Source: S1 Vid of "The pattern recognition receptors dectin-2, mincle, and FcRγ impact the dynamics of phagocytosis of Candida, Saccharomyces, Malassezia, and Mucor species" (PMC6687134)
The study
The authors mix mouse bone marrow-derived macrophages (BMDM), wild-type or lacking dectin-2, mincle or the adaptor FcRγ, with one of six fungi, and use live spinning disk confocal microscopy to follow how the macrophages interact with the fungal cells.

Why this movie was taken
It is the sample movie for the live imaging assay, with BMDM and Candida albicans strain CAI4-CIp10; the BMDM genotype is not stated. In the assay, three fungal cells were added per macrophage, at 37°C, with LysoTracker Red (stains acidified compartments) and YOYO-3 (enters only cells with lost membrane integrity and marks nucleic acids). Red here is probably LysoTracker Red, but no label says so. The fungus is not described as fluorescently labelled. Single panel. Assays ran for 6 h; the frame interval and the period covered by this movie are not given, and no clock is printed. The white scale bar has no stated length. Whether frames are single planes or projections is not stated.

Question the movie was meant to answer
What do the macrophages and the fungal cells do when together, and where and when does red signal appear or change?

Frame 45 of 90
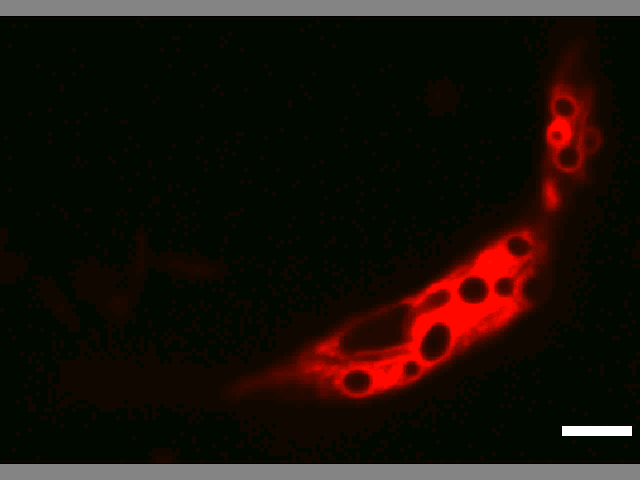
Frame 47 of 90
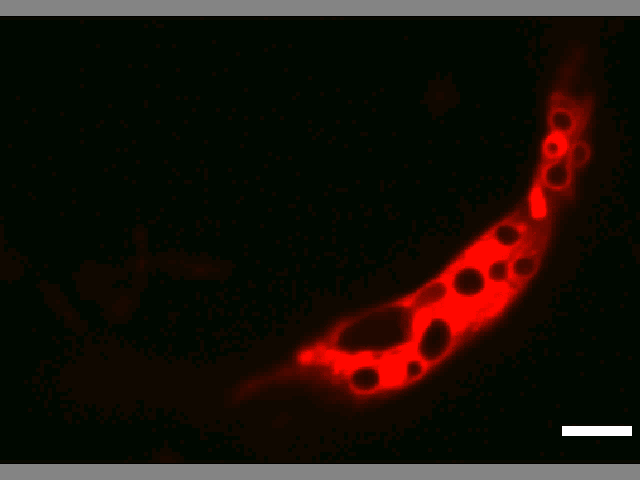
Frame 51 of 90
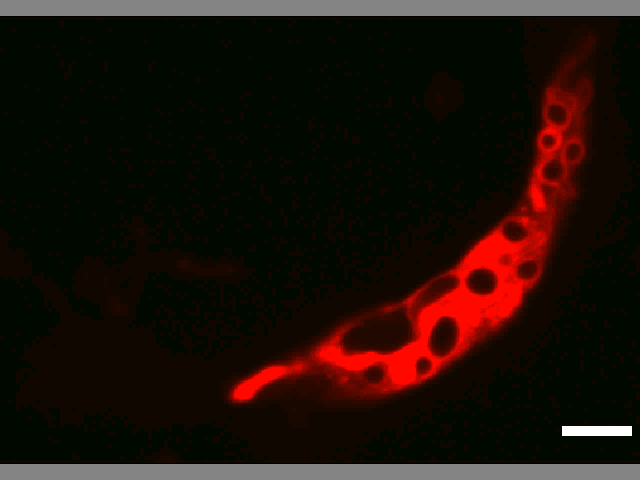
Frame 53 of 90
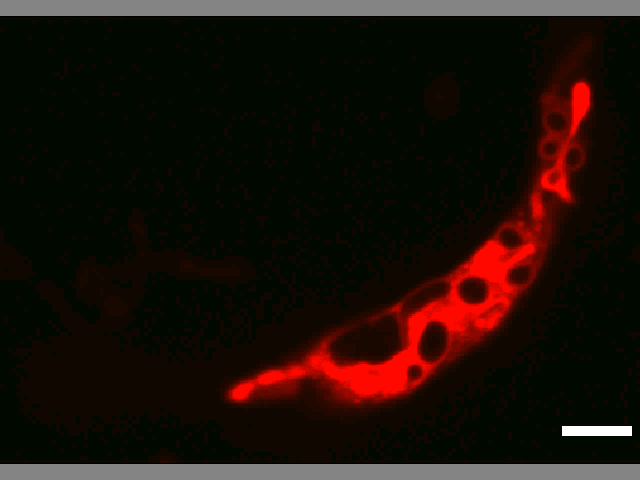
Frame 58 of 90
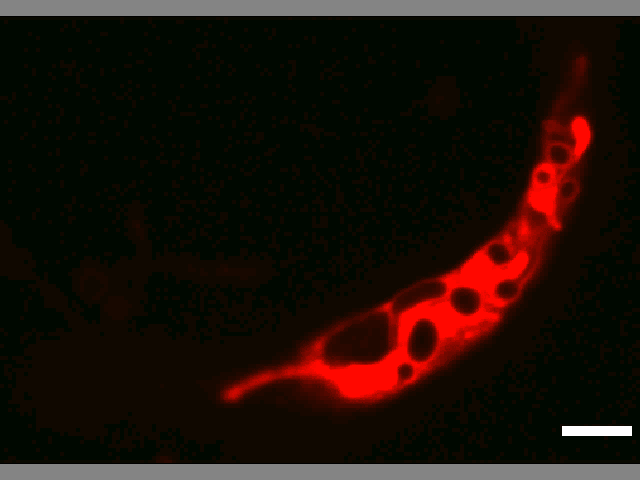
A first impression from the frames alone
Dark lumens switch to solid acid signal one at a time, with no spread to touching neighbours. Seen: the middle rear lumen (by frame 45), rearmost lumen (by 53), slender profile (by 64), small process ring (by 69) and two-lobed flank compartment (by 90) each turn solid, most within one or two sampled frames. Adjacent lumens stay dark, and several keep roughly their outline. Established: in other macrophages LysoTracker entry into Candida has been linked to fungal growth arrest and GFP loss (PMC11482207). Inference: each yeast may lose its barrier as an independent, threshold-like event despite sharing one cytoplasm, rather than the whole cell maturing its phagosomes in step. Lysosomes sliding over a lumen and saturation remain possible.

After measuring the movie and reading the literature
Some swallowed yeasts abruptly fill with red dye
In one macrophage, 3 of 8 dark yeast-shaped holes that turned red did so within a single frame while other holes nearby stayed dark, which may be dye entering a failing yeast, but only one of the three is free of a whole-image disturbance.

What could not be tested comes first. There is no z-stack, DIC, fungal reporter, separate YOYO-3 channel, time base or second movie, so fungal death, a threshold and independence between yeasts are all untested. The one artefact test that could be run went partly against the finding: fills at frames 45, 53 and 89 fall on some of the most disturbed steps of the movie (1st, 2nd and 4th lowest of 48 frame correlations), with large brightness jumps in the distant process.

What is seen: swallowed Candida appear as dark holes with red rims, and I examined 8 that turned red in one macrophage. Three of 8 filled within one frame. The slender profile is the only undisturbed one: its axis went from 50 to 255 between frames 62 and 63, its outline was kept, and dark lumens on either side did not change. The middle rear lumen went from 70 to 252 at frame 45 and did not reappear to frame 57. The two-lobed flank profile filled at frame 89 across both outlines, but only two frames follow. In these two, neighbours stayed dark in the same frame, which a pure focus change does not easily give, but it is not excluded.

The other five do not fit the first reader's rule. The rearmost lumen shrank over three frames while a ring in the distant process filled at nearly the same time. The process ring narrowed over about 15 frames. The large leading lumen filled over several frames around a focus loss. The upper leading lumen looked solid, dark, then solid, and a bead in the process may have become a ring again. The touching flank lobes filled together.

The likeliest cause for the slender profile is dye entry into a yeast whose barrier failed (about 0.6), less sure for the other two. This rests on earlier work: LysoTracker stays around live C. albicans and enters dead cells (PMC4324242), and entry goes with growth arrest and GFP loss (PMC11482207). A covering acidic vacuole, a section change or YOYO-3 bleed-through remain possible.

The nearest known paper, PMC11482207, already shows one internalised cell filling while another does not. The source paper measures first LysoTracker localisation; the text passages read and Figs 1, 4-8 and S1 Fig do not describe later filling of the fungus. What remains new is small: a fill within one frame, seen undisturbed once.

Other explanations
1. Focus, stage or section change (a lumen leaving the plane, or a red layer entering it). About 0.1 for slender, 0.3 for middle rear and flank, 0.5 for rearmost and large leading lumens. For: disturbance ranks in a check, shrinking area in a check. Against: slender is undisturbed; neighbours stay dark in the same frame; outlines kept.
2. Acidic vacuole or lysosome covering the lumen, or filling space around a shrunken yeast. About 0.2. For: mobile solid red bodies at frames 36-38 and 53; possible reversals. Against: whole-outline filling of slender and both flank lobes.
3. YOYO-3 bleed-through on fungal nucleic acid. About 0.1. For: dye present, abrupt bright fill. Against: impermeant dye would have to be engulfed; channel unstated. It would also mean fungal permeabilisation.
4. Display saturation alone. Below 0.05 for the one-frame fills, since lumens were at 50-75 one frame earlier.
5. Whole-cell synchronous maturation. Not supported: changes fall at different frames, and red rims preceded filling.

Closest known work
Nearest: PMC11482207 (opened). LTR-stained macrophages with C. albicans; one internalised cell becomes LTR-permeable with growth arrest, DIC change and GFP loss while another LTR-haloed cell in the same sequence does not. Same: halo to filled, cell by cell. Differs: peritoneal macrophages, filaments, viability readouts. Left as new here: only a one-frame fill in a heavily loaded BMDM, 3 of 8 changes, 1 of them undisturbed.

PMC4324242 (opened): same strain background; LTR peripheral to live and penetrating dead Candida. Differs: cells killed beforehand.

PMC9512794 (opened): phagosomes in one cell mature autonomously. Differs: beads.

PMC9589029 (opened) and PMC4238376 (opened): LTR live imaging of Candida; no stepwise fills in the passages read.

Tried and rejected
- 'One at a time' as a general rule: rejected (rearmost and lower process ring together, frames 52-54).
- 'No spread to touching neighbours': rejected for the flank lobes unless they are one mother-bud pair.
- 'No focus artefact': holds for slender only. My first version called all three clean; that is withdrawn.
- Basin search in a check lost most targets by sliding into background; only controls B, the upper leading lumen to frame 59 and part of the large leading lumen were usable.
- The a check tracker for 'M' latched onto the rearmost lumen; checks were used instead.
- A check slender and flank-A masks leaked, and fixed-mask controls drifted; slender was redone with an axis profile, whose frames 59-60 are misplaced.
- In a check the outline masks for slender and flank B touch the edge of their boxes, so their overlaps (0.86 for slender) are approximate.

